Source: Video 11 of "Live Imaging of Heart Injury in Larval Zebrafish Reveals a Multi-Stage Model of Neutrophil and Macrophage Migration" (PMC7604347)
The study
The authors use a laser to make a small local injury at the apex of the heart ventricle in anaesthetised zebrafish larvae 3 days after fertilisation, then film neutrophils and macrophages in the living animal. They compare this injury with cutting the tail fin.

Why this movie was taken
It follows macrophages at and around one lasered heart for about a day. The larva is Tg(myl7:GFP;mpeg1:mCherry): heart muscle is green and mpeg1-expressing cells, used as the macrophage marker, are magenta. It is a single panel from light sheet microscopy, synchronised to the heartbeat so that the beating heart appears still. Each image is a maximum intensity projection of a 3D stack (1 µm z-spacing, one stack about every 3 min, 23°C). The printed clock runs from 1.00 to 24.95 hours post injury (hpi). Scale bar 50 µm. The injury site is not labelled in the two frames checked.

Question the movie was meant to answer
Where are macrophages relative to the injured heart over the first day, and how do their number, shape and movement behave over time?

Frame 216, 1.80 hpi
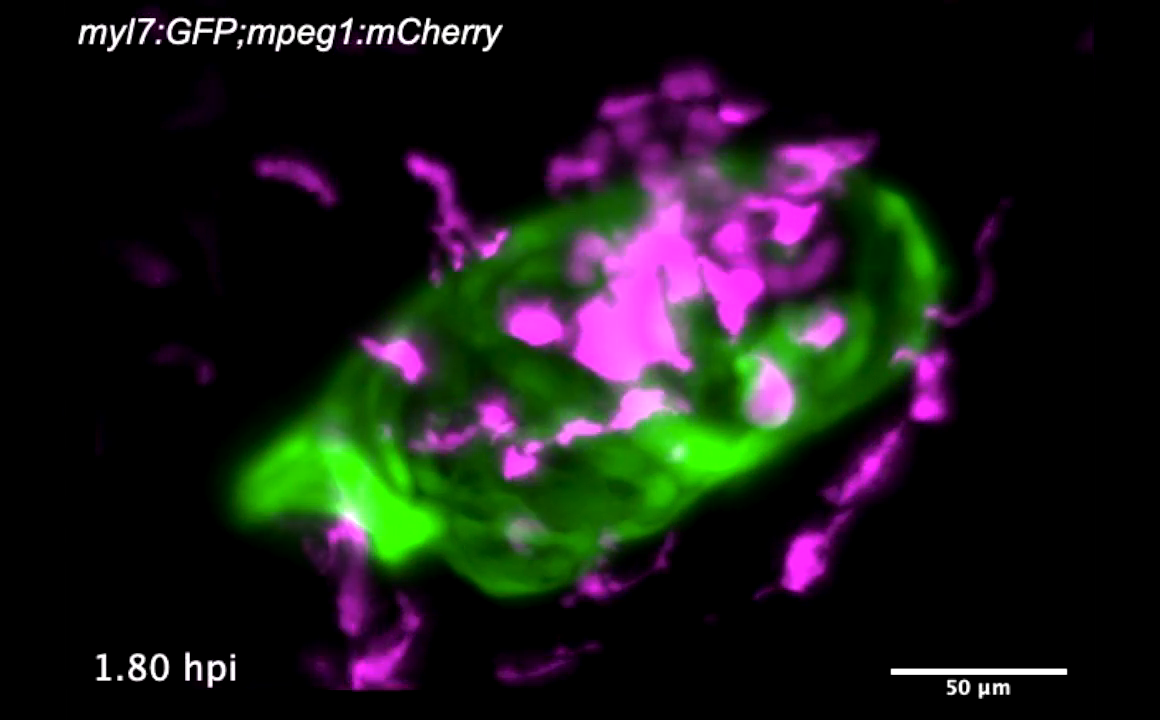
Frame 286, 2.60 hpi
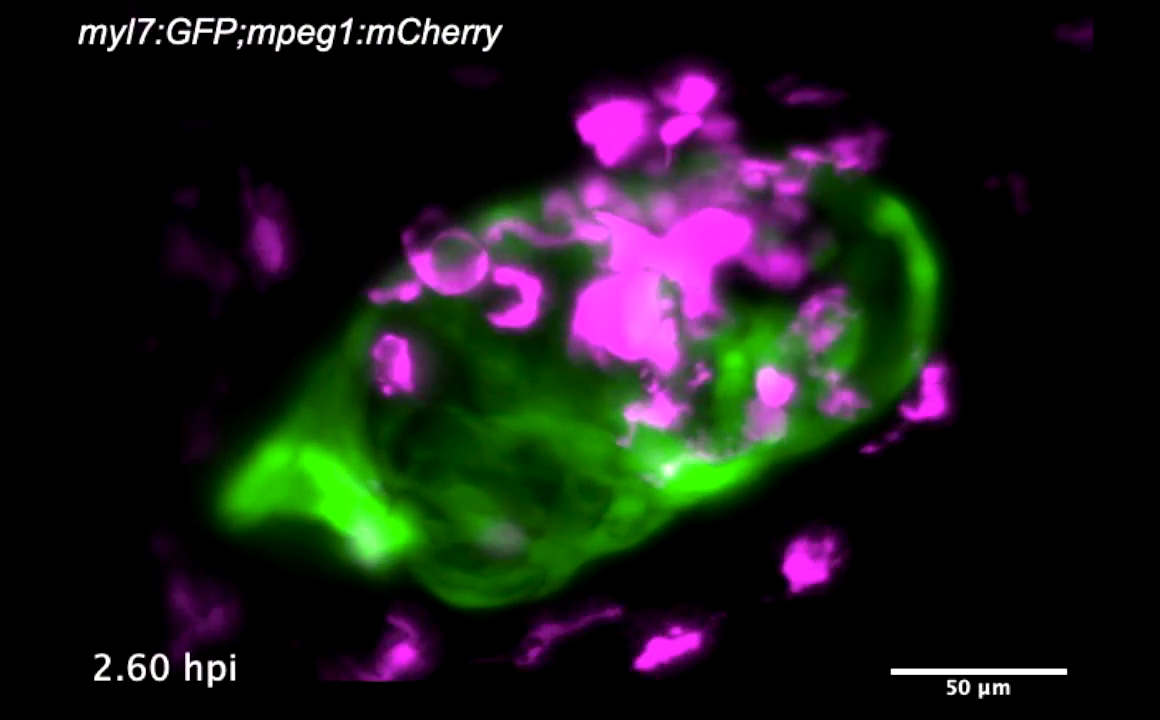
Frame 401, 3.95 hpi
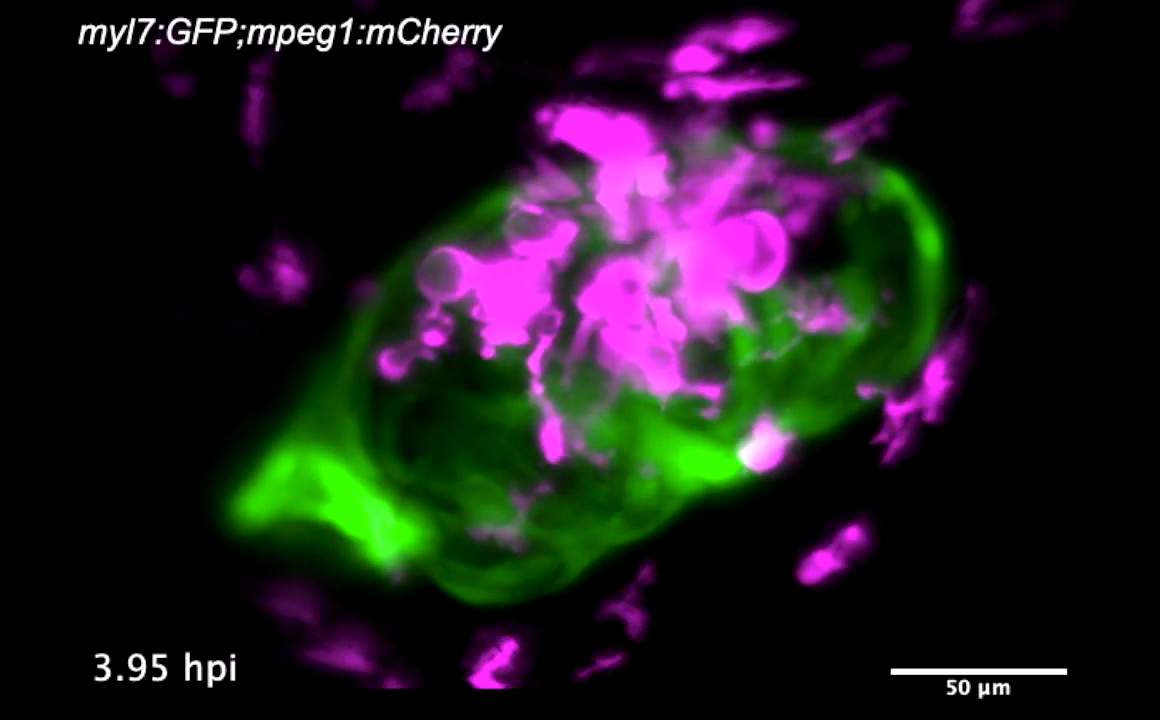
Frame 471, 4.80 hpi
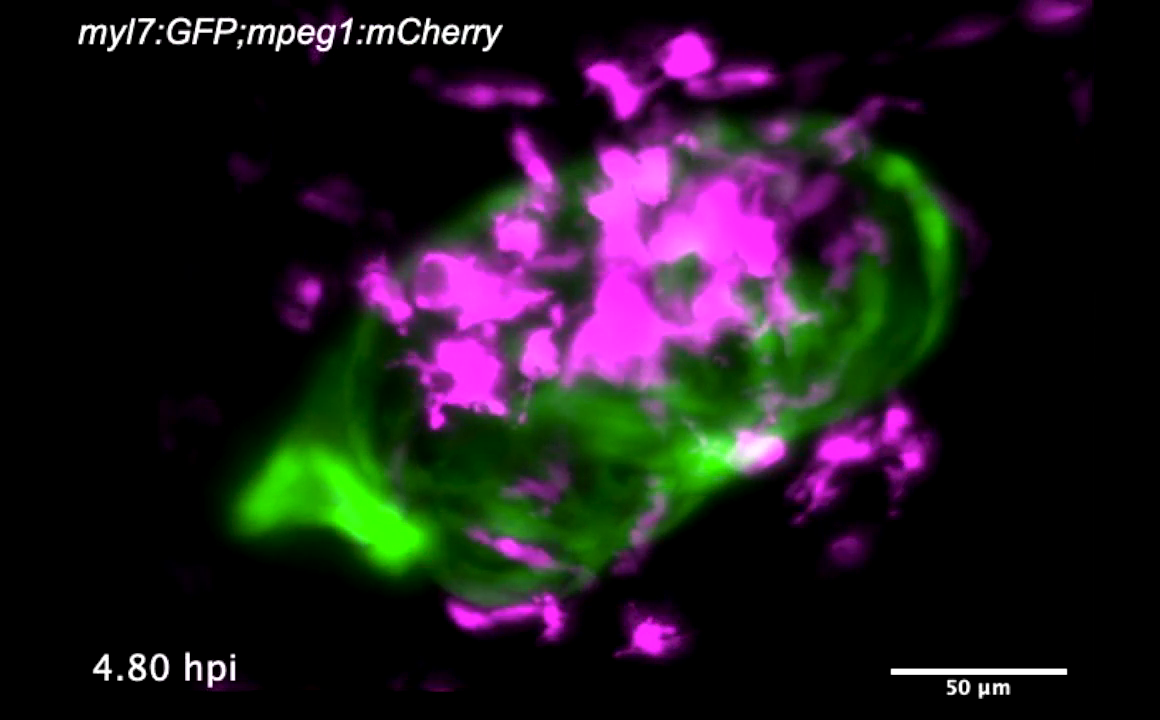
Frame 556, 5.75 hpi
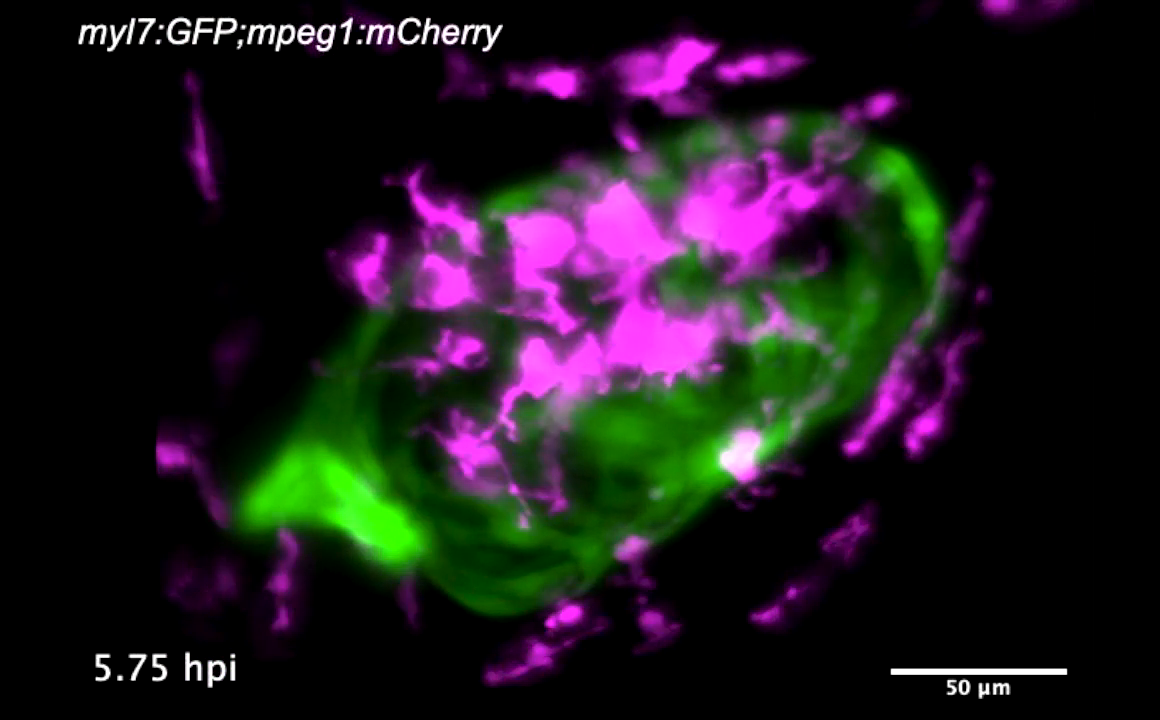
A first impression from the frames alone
Several macrophages form very large, thin-walled spheres in the first hours after injury. The frames show thin mpeg1-positive shells about 15-25 µm wide around a nearly unlabelled interior, with up to three visible at once at 3.65 hpi. One persists from about 2.05 hpi while others open, fill and reform. Later hollows are mostly smaller. The interiors show no distinct GFP cargo. Inference: the spheres are large enough to hold a whole cell, so they could be macrophages around corpses that have lost GFP or never had it, such as endocardial cells, blood cells or leaked cardiomyocytes. Giant fluid-filled macropinosomes, or ballooning of stressed macrophages, are alternatives. Their concentration within 2-4 hpi suggests an early injury-linked phase.

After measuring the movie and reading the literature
Macrophages wrap dark, cell-sized spaces after heart injury
In one zebrafish larva filmed after a laser wound to the heart, immune cells at three places bent into cups or thin shells around round, unlabelled spaces about as big as a cell, but the film cannot show what is inside.

The tests that would settle this, z-slices, a cargo label, a fluid dye and a sham heart, cannot be run on the supplied projections, and the one other lasered heart with macrophages, Video 12, shows no comparable shell in 32 sampled frames. All that follows is three sites in one larva.

The shapes themselves are real. At site A a macrophage arrives elongated, bends into a cup, hooks round and becomes a complete ring between about 1.86 and 2.0 hours after injury. Its shell measures 14.7-16.6 µm peak to peak and 19-22 µm outside in six of nine frames fitted, and it is visible to about 4 hours. At site B a cell makes repeated open C-shapes and near-complete rings round a dark space 17-19 µm across, whose centre stays within 3 µm for 0.6 hours, though ring coverage is only 0.64-0.83. Site C is a partial ring beside saturated cells with no reliable size. So a full cup-to-shell sequence was seen at one of three sites.

Cups that close, or reopen round the same space, look more like wrapping of a round body than a vacuole swelling within a cell. The source paper reports necrotic and apoptotic cells and GFP loss at the lesion at these times, so a dead or extruded cell is a reasonable guess, at about 50%. What is untested is whether the space is solid, whether it is a corpse, whether any shell is sealed and whether injury causes it. Several measurements do not help this reading. A narrows slightly and drifts about 8.5 µm. A's interior is as green as, or greener than, its surroundings, so GFP cargo there is unresolved; only B clearly lacks a GFP excess. A and B lie away from the arrowed apex. A fluid vacuole, spreading over an unlabelled bump and overlap in projection remain open.

The claim of a special early phase is not established. The strict detector's four large rings are all sphere A, and it missed B and C; a looser cut added one ring at 7-8 hours. Smaller hollow cells occur later, and saturation may hide others.

I found no report of the spheres in the source passages, Figures 1, 2 and 6 or supplement text; Figures 3, 4, 5, 7 and 8 were not opened. The nearest paper, by the same group, describes macrophages taking up small GFP-positive debris and necrotic cells leaving independently of macrophage contact. What remains new is the size, form and timing in one animal: a modest case of known behaviour, worth checking in the original stacks.

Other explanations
1. Giant fluid-filled vacuole or macropinosome, or ballooning of a stressed macrophage: 0.25. For: smooth, thin-walled, apparently empty; A narrows from 16.5 to 14.7 µm. Against: A begins as a cup on a moving cell and B is repeatedly an open cup. A macropinocytic cup closing on fluid could also begin this way.
2. Macrophage spread over a fixed bump, recess or epicardial/pericardial cluster without uptake: 0.15. For: B stays in place while cups open and close. Against: A's centre moves about 8.5 µm and no round outline is evident in GFP; an unlabelled bump would not be seen there.
3. Separate cells overlapping round a gap in projection: 0.10. For: C and part of B lie among saturated cells, B's ring coverage is only 0.64-0.83, and a loose detector fired widely on gaps. Against: A is an isolated ring with a 2-3 µm wall in 6 fitted frames.
4. Contents: a single erythrocyte seems too small (established knowledge); endocardial cell, cardiomyocyte ghost or several cells cannot be separated.

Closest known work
Nearest opened: PMC9616726 (keyword passages), same group, same transgenic combination, larval heart laser injury. Same: macrophages internalise myocardial debris (9 hpi z-slice); necrotic cells cleared at 0-2 hpi. Different: small GFP+ pieces; necrotic cells disintegrate or are squeezed out independently of macrophage contact; spherical macrophages from 24 hpi. What is left as new is only the size (15-19 µm shell peaks at two sites), the cup-to-shell form and the 2-4 hpi time, in one larva.
PMC11171791 (passages): zebrafish PIKfyve mutants with giant fused-lysosome vacuoles in macrophages; mutant, CHT, no injury.
Not opened, abstracts only: PMC9674339 and PMC4553390 (zebrafish microglia engulf apoptotic or laser-killed neurons); PMC6396166 (cultured macrophages engulf necrotic thymocytes).

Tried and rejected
First ring detector: no output. Loose detector: 2,430 hits, many on gaps between cells, all day, time course discarded. Gradient fit: returned no large ring above 0.85 although rings are visible by eye, so its nulls were not used. Inner-edge fit: failed in 3 of 9 A frames and 2 of 3 C frames; above threshold recovered only A, so it cannot establish an early-only phase. Duplicate frames were skipped. GFP cargo in A unresolved because of bleed-through and heart behind it. Sealing and z-position cannot be tested from projections.

